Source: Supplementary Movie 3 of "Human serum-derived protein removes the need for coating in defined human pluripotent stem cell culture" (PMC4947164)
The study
The authors test inter-alpha-inhibitor (IαI), a protein from human serum, as a soluble supplement to the defined medium E8, and compare it with E8 on vitronectin-coated plates for growing human embryonic and induced pluripotent stem cells.

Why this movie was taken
To follow cells of the human embryonic stem cell line NCL1 after they were split into single cells with the enzyme TrypLE. They were seeded in one well of a 6-well plate without a coating, in E8 with IαI (50 µg/ml is the paper's standard dose) and 10 µM ROCK inhibitor (Y-27632). The title card reads passage 4. Single panel, label-free greyscale light imaging with an oCelloscope inside an incubator; no fluorescent marker. One image every 15 min from seeding, up to 120 h; medium changed about every 24 h. No clock or scale bar is visible in the frames supplied, and the scale is not stated. The movie opens with a title card.

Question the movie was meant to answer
What do individually seeded cells do over the following days in this medium on uncoated plastic?

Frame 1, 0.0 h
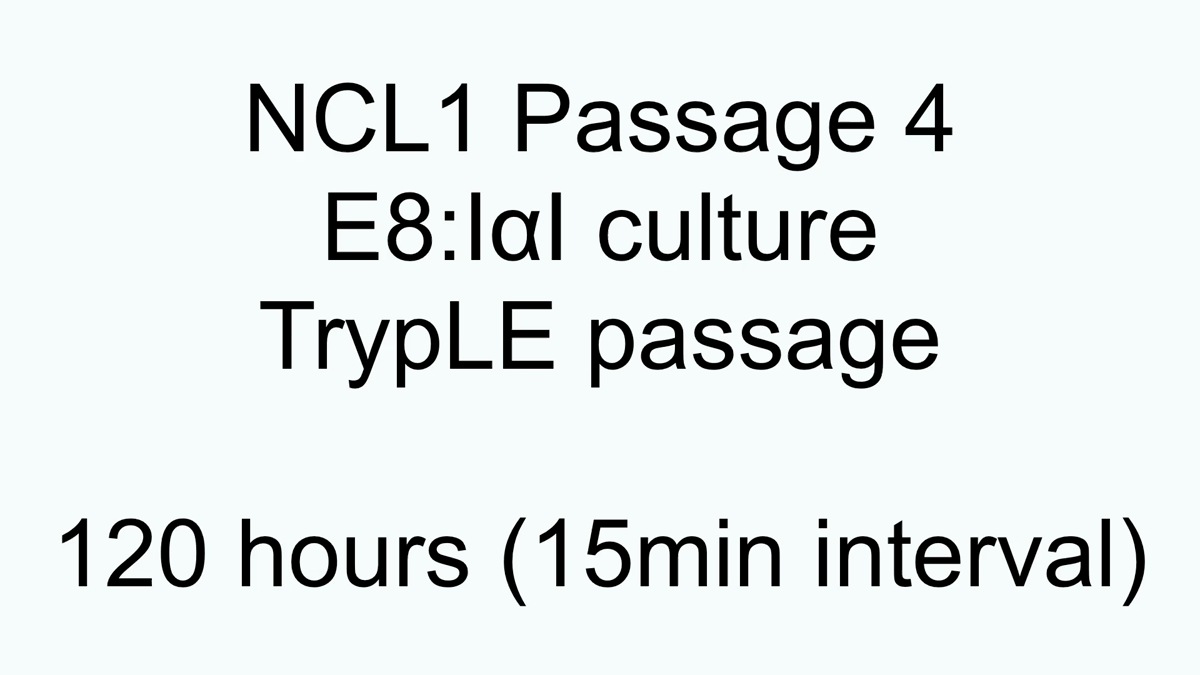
The system is a population of human embryonic stem cells (NCL1) that has to rebuild its attachments after being separated into single cells. These cells normally live as a tight epithelium. E-cadherin joins neighbours, and integrins grip matrix proteins and signal through focal adhesion and Src-family kinases to support spreading and survival. TrypLE cuts the cells free, and in other work, isolated human pluripotent cells then over-activate ROCK and actomyosin, bleb and often die. Y-27632 blocks ROCK, relaxing this contraction so that cells have time to re-attach.

E8 supplies FGF2, TGFβ and insulin to sustain self-renewal and growth, but no matrix protein, so plates are usually coated with vitronectin, which αvβ5 integrin binds. Here the plastic is bare and IαI is dissolved in the medium. IαI is a serum proteoglycan whose two heavy chains are joined to bikunin by chondroitin sulfate. The test is whether single cells in this medium can attach, spread, survive and divide into colonies, or instead stay round, clump in suspension or die.

The cells' state cannot be read yet, because this frame is only the title card, confirming line, passage, medium and TrypLE splitting. Just after seeding they are probably round and unattached, but the first cell images must show that.

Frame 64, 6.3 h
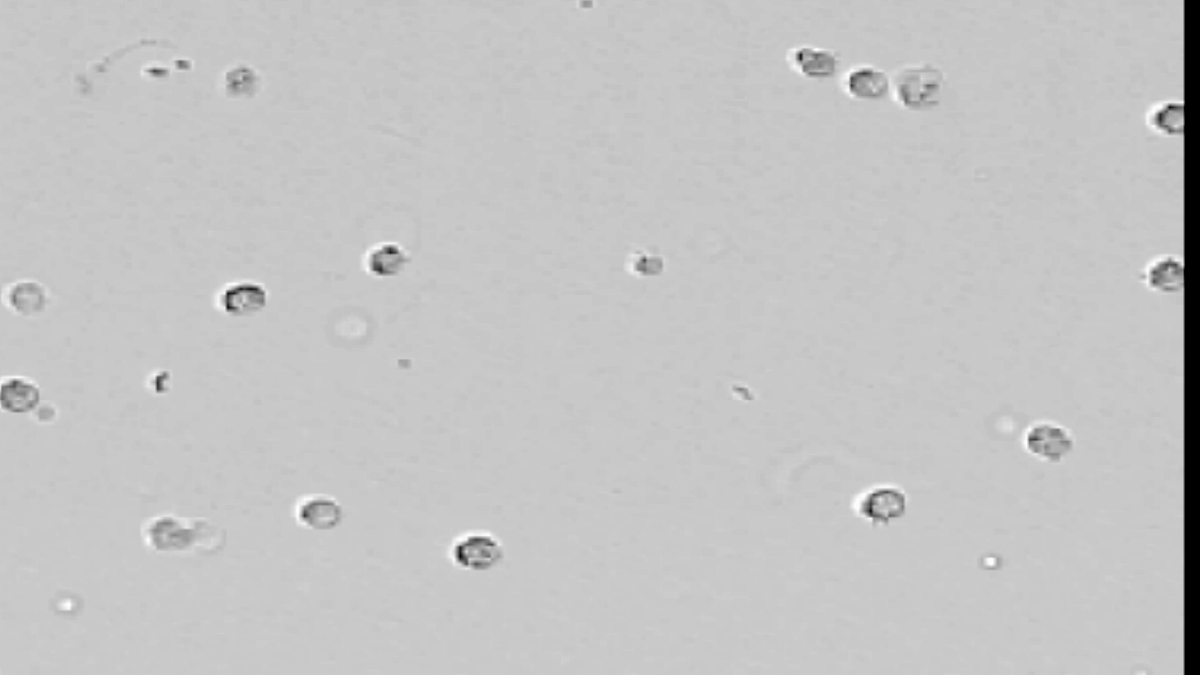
The cells are at the start of the process: nearly all are separate and round, so TrypLE did produce single cells and none has yet built a broad adhesion to the plastic. A rounded cell has its cortical actin pulled into a shell; to spread, integrins must engage something on the plastic and drive Rac/Arp2/3 actin growth outward. A few cells show tiny projections at their edge, possibly early filopodia or small blebs, but no cell has a flat lamella. One still image cannot separate loosely attached cells from settled ones.

Some cells are probably damaged: one carries a large pale bulge, like a bleb or a ghost cell beside it, and small fragments lie between cells. Most others are compact with intact outlines, consistent with ROCK inhibition limiting blebbing. Three cells sit in a row, perhaps chance contact or an incomplete split.

This is the first culture image after the title card, so it was probably taken close to seeding and not 6.3 h later. Roundness here is the expected starting state, not failed attachment.

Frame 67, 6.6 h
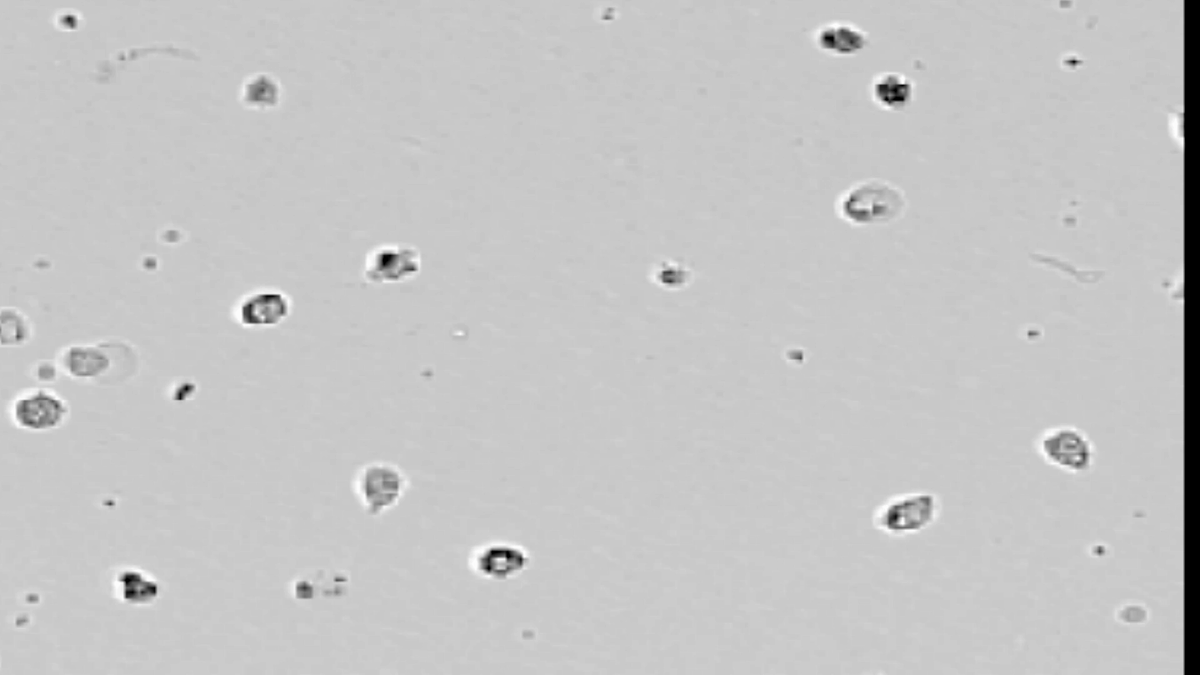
The population is splitting into cells that have probably gained a first hold on the plastic and cells that are still loose. Many cells keep their spacing relative to one another while the whole field shifts slightly, and several of these are no longer simple spheres: one is stretched into an oval, another is angular, and others carry small projections. This fits integrins beginning to engage a surface and local actin growth pushing the edge out, although none has a flat lamella. What they grip, perhaps protein adsorbed from the medium, cannot be seen.

Other cells are displaced well beyond that shared shift, so they are probably drifting, loosely held. Clear, pale bulges now sit on two of these displaced cells, which favours large blebs and suggests membrane damage; whether one of them is the bulged cell seen before cannot be settled, because loose cells move too far between images. The row of three has broken up, with one cell well away, so they were probably in loose contact rather than joined by firm cadherin junctions. Some loose cells have become dark and lobed, probably dying, and more small fragments have appeared.

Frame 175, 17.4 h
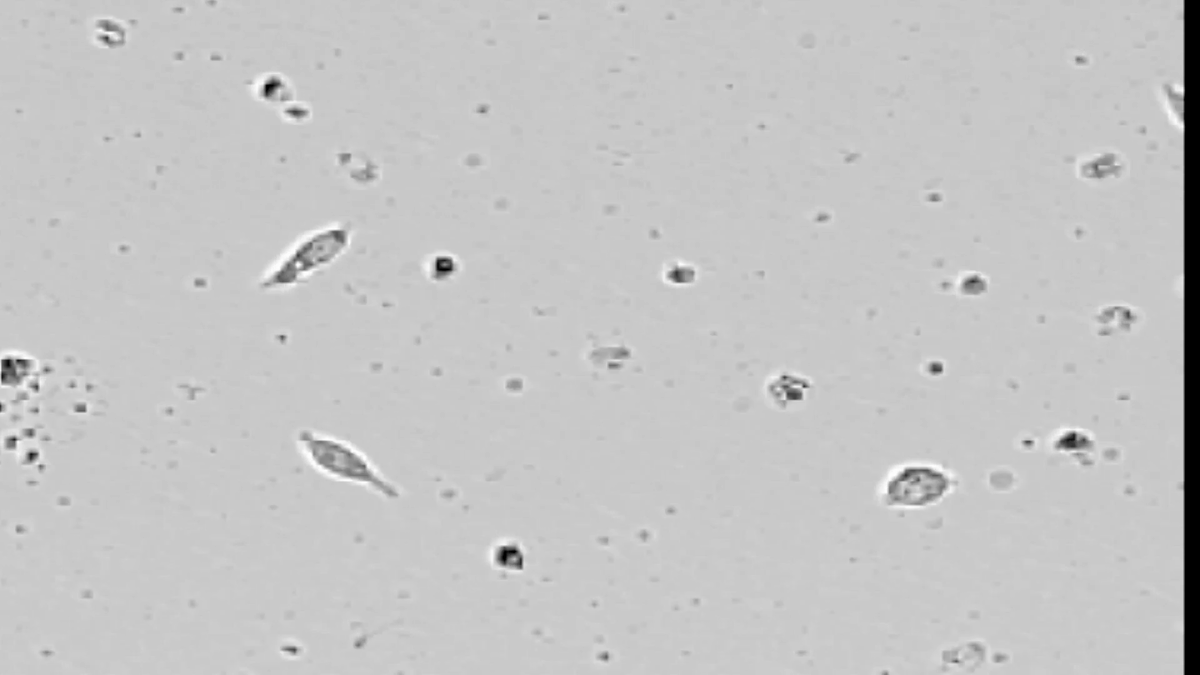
The population is being sorted by adhesion and survival: three tracked cells have gained traction on the bare plastic, while several others have died. One cell sent out a process by 8.4 h, flattened into a triangle by 10.2 h, then drew back to a compact oval with small tips. Two others became spindles, one from about 10 h and the other only after 13.8 h. Such reversible, unsynchronised shape change implies integrin contacts that form and release, with actin protrusion at the ends. Low actomyosin tension under ROCK inhibition, and no neighbours to join, probably favour the tapered shape.

Keeping position does not ensure survival: one cell stayed put and round until 12.0 h, then broke into dark bodies by 13.8 h, as in apoptosis. An angular cell fragmented by 10.2 h, so early angularity was a poor sign of lasting attachment. Weak integrin survival signalling or dissociation damage could explain these deaths. No division or colony is visible yet.

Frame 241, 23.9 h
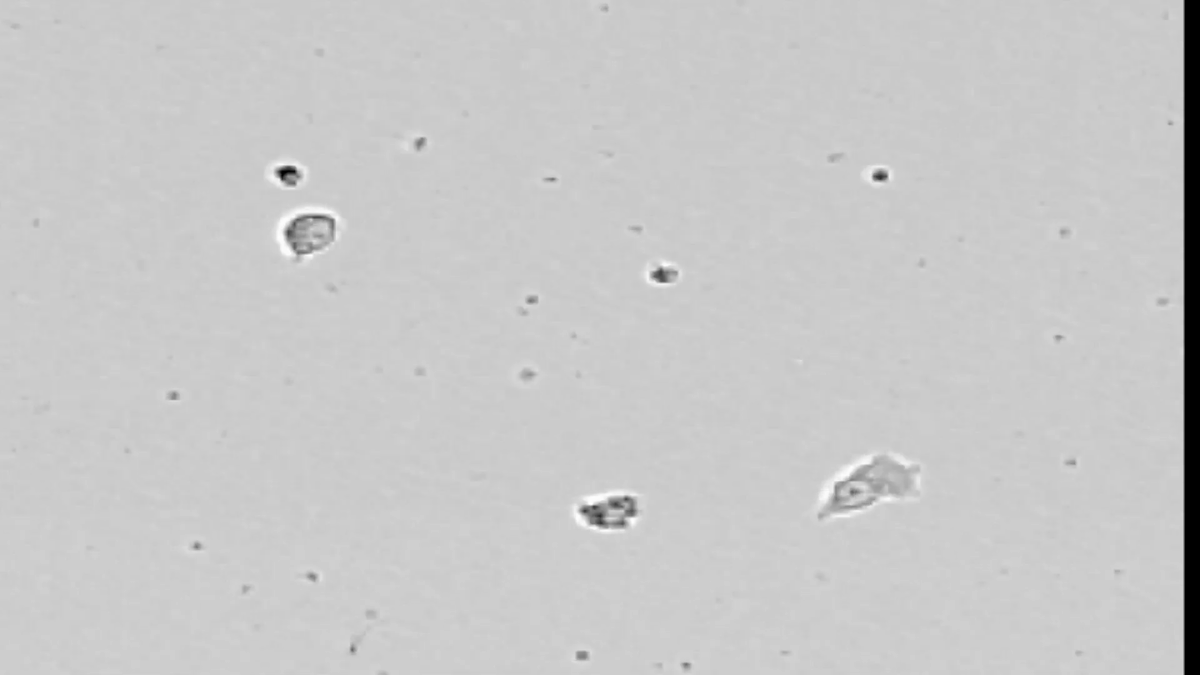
The attached cells have taken three different courses, and only one has spread firmly. The right-hand cell stayed a compact oval until 19.6 h, broadened from 20.6 h, and by 23.9 h has a thin, pale sheet opposite a tapered tail. This is the first clear lamella, probably driven by Rac and Arp2/3 actin growth on stronger integrin contacts, with front-rear polarity emerging. The upper spindle retracted into an oval by 18.5 h and remains compact but intact, probably with fewer contacts. The lower spindle collapsed into a dark, blebbed mass within about an hour, as in apoptosis, so traction did not guarantee survival.

Between 22.8 and 23.9 h, most corpses and debris disappeared together, fitting the daily medium change. Both living cells withstood it, better evidence of adhesion than stillness alone, although one small dark body also stayed. The lobed mass now between them may be the dead spindle, displaced. Neither survivor has visibly divided.

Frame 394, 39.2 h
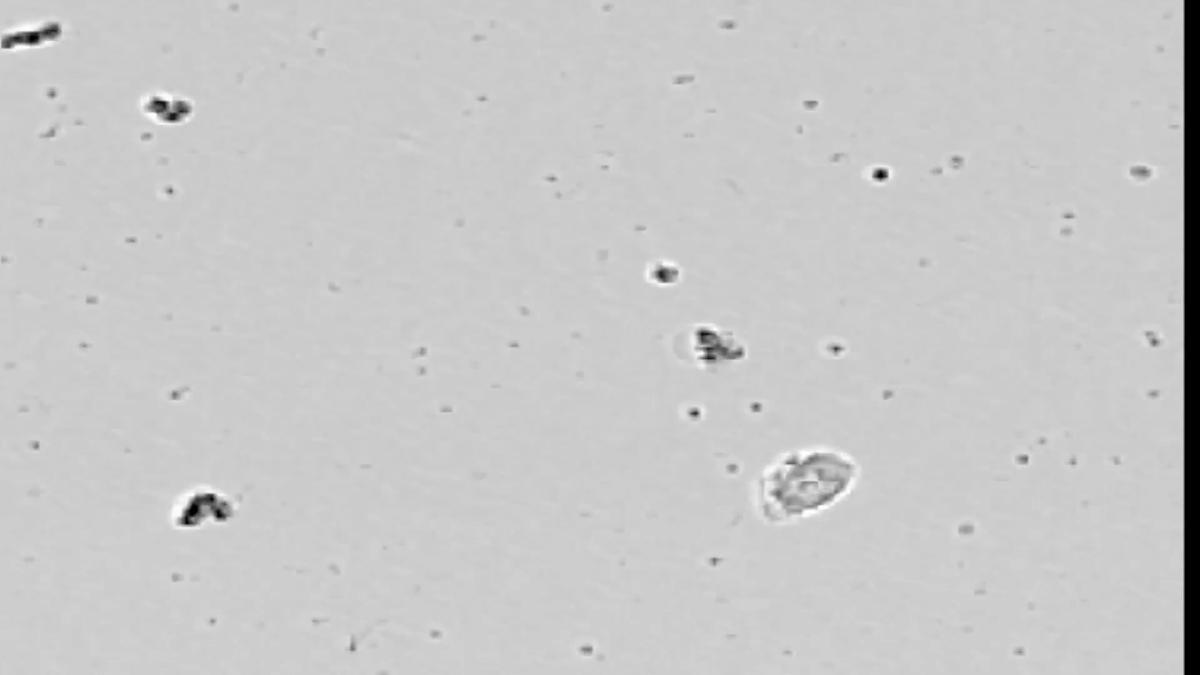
The one surviving founder cell spreads, rounds up and divides, so the clone now consists of two daughters. It narrowed to a spindle by 26.5 h, then flattened into a broad, thin diamond with a distinct nucleus by 29.0–32.6 h, implying that integrin contacts on the bare plastic could support wide actin-driven protrusion. At 32.9 h it was a tight sphere with less than half that footprint, as mitotic cells are when they release much of their adhesion and stiffen their cortex. It elongated by 33.5 h, and at 33.8 h two similar rounded daughters met at a narrow waist, as in late cytokinesis. By 34.1 h they were flattening side by side, and they now lie so tightly packed, probably held by E-cadherin, that they look like one compact oval. This division comes about 27 h after the first culture image; normal human embryonic stem cells given Y-27632 elsewhere took a median of 12 h (PMC4110749), so slow attachment may have delayed the cycle.

The upper oval cell darkened by 26.5 h, became lobed and had left its site by about 29.6 h, probably by apoptosis and detachment. Withstanding the medium change therefore did not predict its survival. The other dark lobed bodies come and go, fitting loose corpses.

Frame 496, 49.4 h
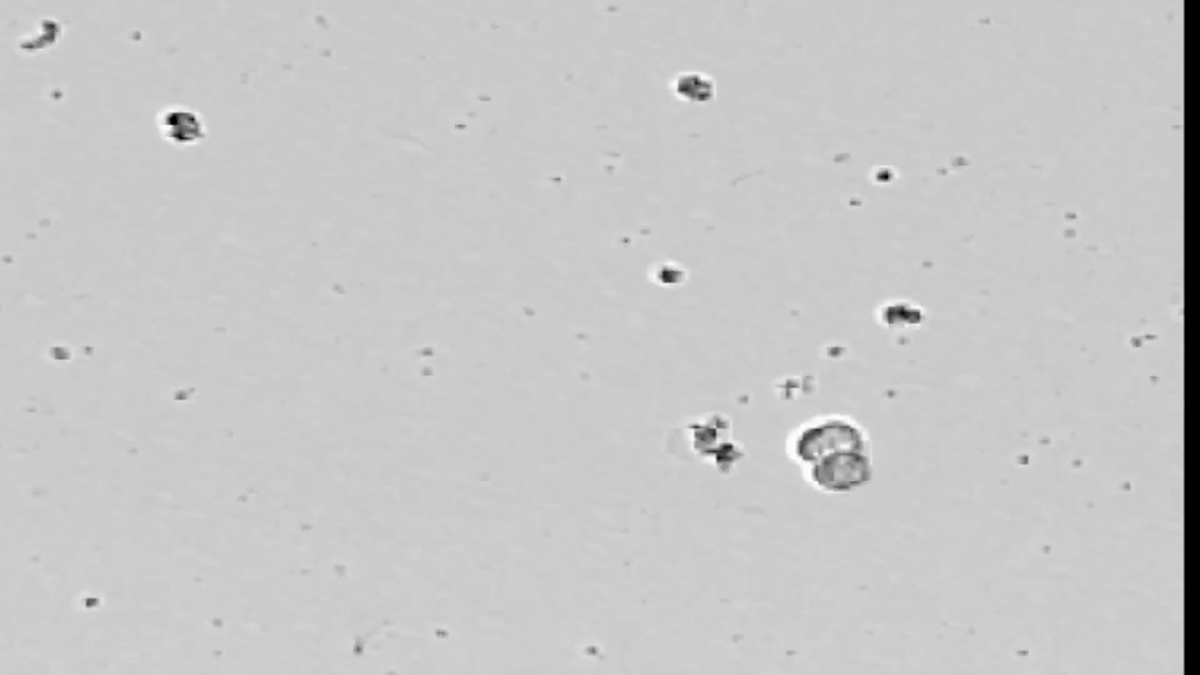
The two daughters grow as a joined pair and then round up almost together, probably entering their own mitosis. The pair lengthened and flattened by 40.9 h, an inner boundary showed around 42.6 h, and by 44.3 h two lobes met at a notch. From about 45.5 h two nuclei could be made out. The cells broadened together to 47.9 h, and at 48.2 h a deep cleft ran between them, each cell holding its own flattened shape on the plastic.

From 48.5 h both cells drew in. By 49.1–49.4 h the pair had turned and become two thick bodies with a sharp boundary, with little more than half the footprint of 47.9 h. Mitotic rounding is the best explanation: both cells are sisters born at 33.8 h, the interval of about 15 h matches the median between divisions of human induced pluripotent cells (PMC10878516), and sister human embryonic stem cells tend to share G1 length (PMC6782112). They stay in contact while substrate contact shrinks, so cell-cell adhesion is probably outlasting integrin hold. A shared contraction cannot be excluded from this moment alone. The field has not shifted and corpses nearby remain, so no medium change triggered it. Neither body has fragmented.

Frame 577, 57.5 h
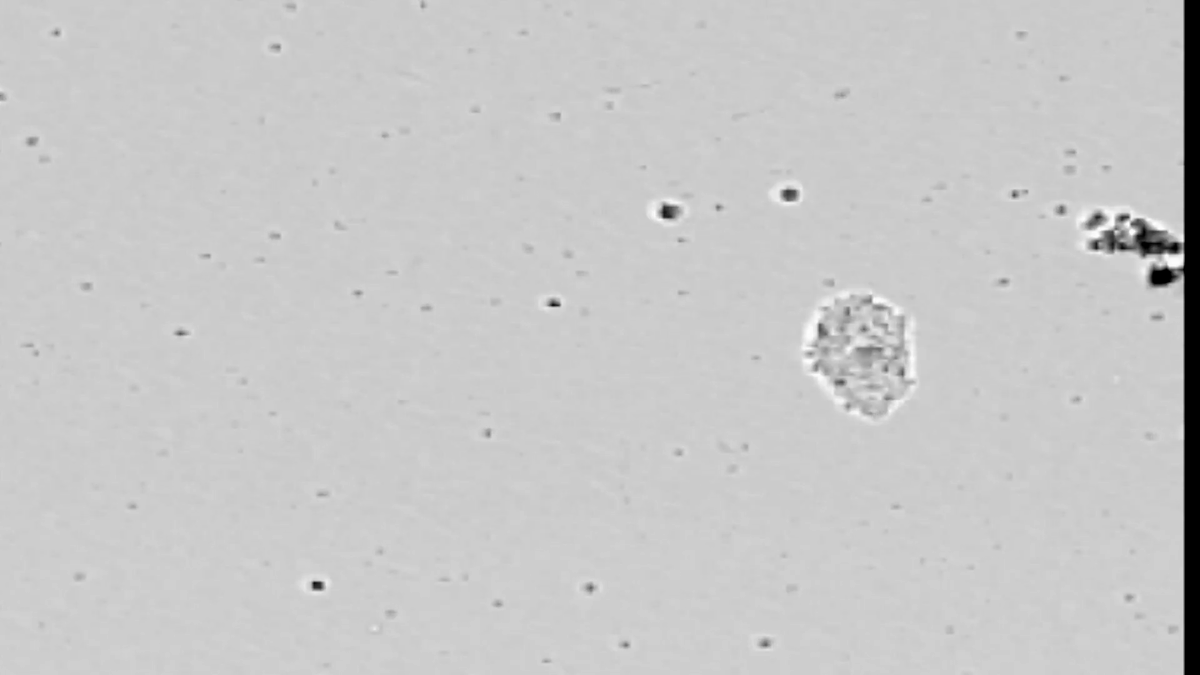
The clone goes from two cells to four and re-spreads into a flat, coherent colony that holds firmly to the bare plastic. The rounded pair became a tight multi-lobed cluster by 50.0 h, and by 50.6 h it had flattened into a broad polygonal sheet about twice its rounded footprint. Four nuclei can be made out in this sheet between 50.6 and 51.8 h, set around a small bright gap where the cells meet. Both sisters therefore divided within about an hour of each other, which identifies the rounding at 49.4 h as mitotic. A dark body newly at the sheet's edge could be an extruded dying cell or a captured corpse.

Nearly all other corpses vanished by 52.1 h as the whole field shifted, which looks like the medium change. The colony kept its place relative to marks on the plastic, so its integrin contacts withstood it without rounding.

The colony then stayed similar in size but became rounder and coarser in texture, so single nuclei were lost from view, probably as cadherin junctions and cortical tension compacted it. By 57.5 h it extends a blunt point, suggesting renewed protrusion. The dark clump is probably drifting dead cells.

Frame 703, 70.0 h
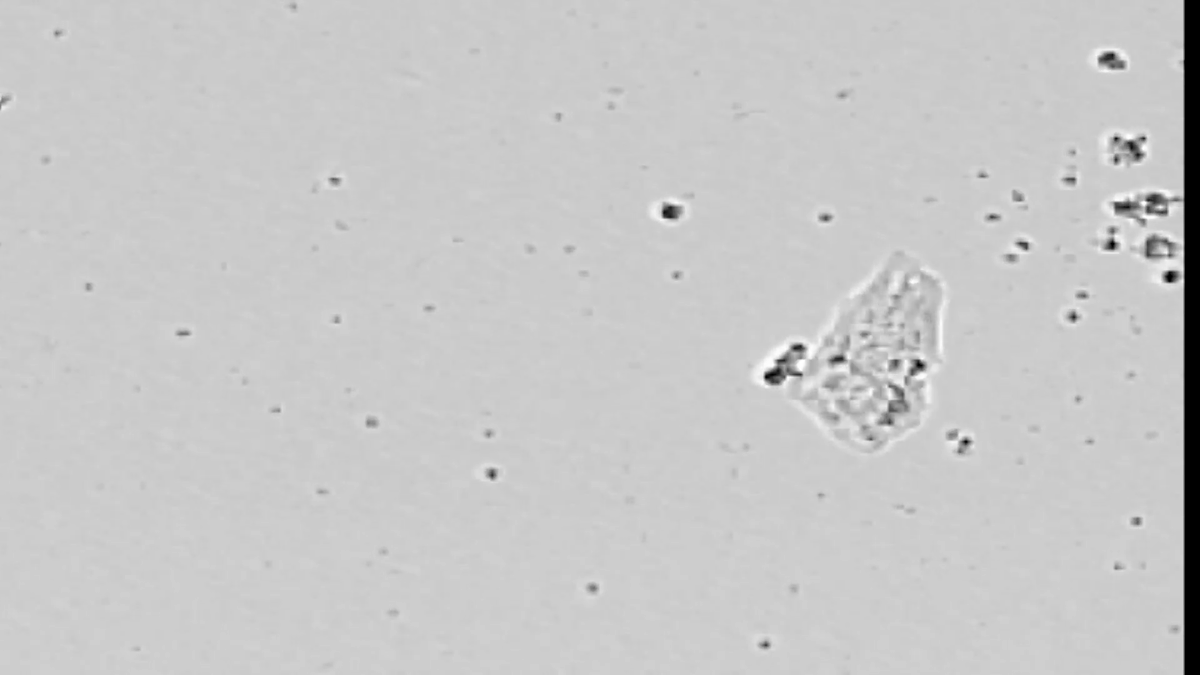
The colony goes through another round of rounding and re-spreading, and comes out much larger, probably a third division round. It stays compact and coarse to 61.6 h. Between 61.9 and 62.8 h smooth, thick lobes bulge from it, and by 63.1–63.7 h it is a lobed mass with one nucleated cell drawn out along a thin process, whose branched tip still holds the plastic slightly beyond the old outline. By 65.8 h the colony is a flat, pointed sheet with its apex near the former process tip, as if Rac-driven spreading widened along that hold. It broadens through 70.0 h to about 1.7 times its footprint at 61.6 h.

No clearance of debris marks a medium change here, so the change came from within. It follows the two-to-four-cell division by about 13–14 h, close to a normal cycle, so near-synchronous mitosis of the four cells is the likeliest cause. Single cytokineses overlap and are not resolved, and the cells cannot be counted afterwards.

The crescent beside the contracted colony may be a shed, dying cell. The clump now at the opposite edge is probably a captured drifting corpse, while dark bodies over the sheet could be dying or rounded cells.

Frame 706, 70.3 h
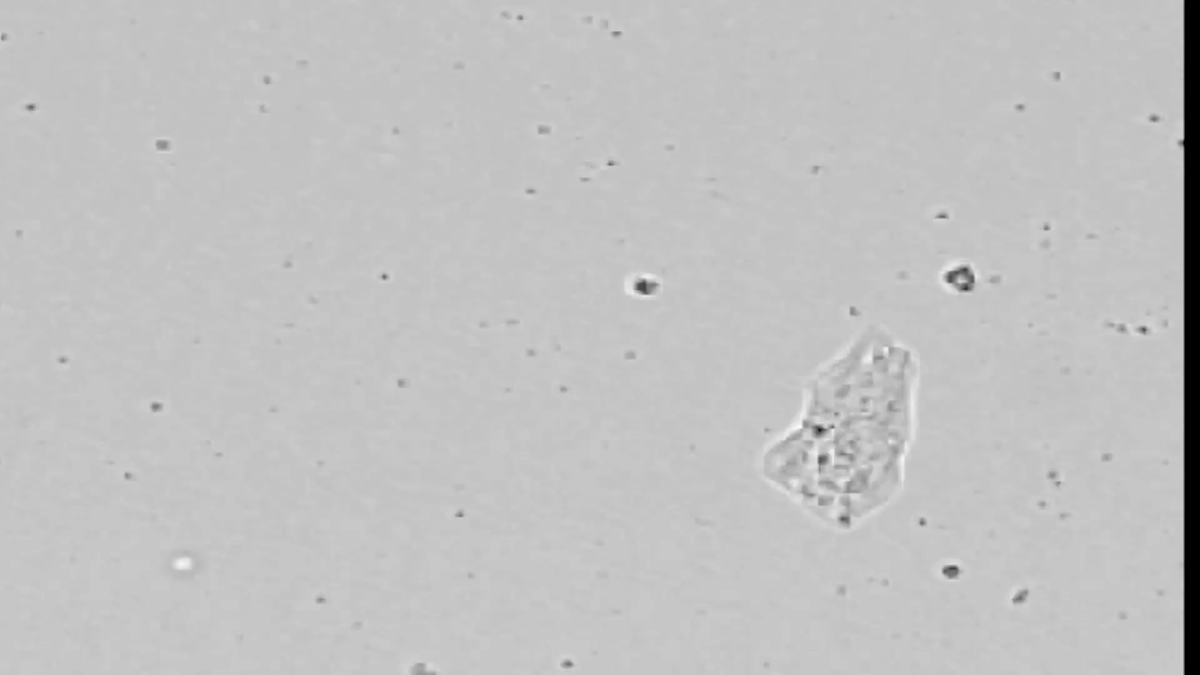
The colony stays spread and attached through what is probably the next medium change, while loosely held dead material is removed. Within about 15 min, the corpse group beyond its edge and most debris beside it disappear. The whole field also shifts, as if the plate had been handled, but the colony's apex, base and outer edge keep their positions relative to persistent marks on the plastic. Its integrin contacts therefore withstand the disturbance without rounding or retraction, so washing alone does not make these cells round up, in contrast to the division rounds.

The clump at the colony's side is gone, exposing a rounded lobe whose corner was already present, so this is not clear evidence of new growth. Most dark bodies over the sheet have also gone; they were probably loose corpses rather than mitotic cells, though at least one remains. The new angular body nearby is probably redistributed dead material. No cell divides visibly in this short step.

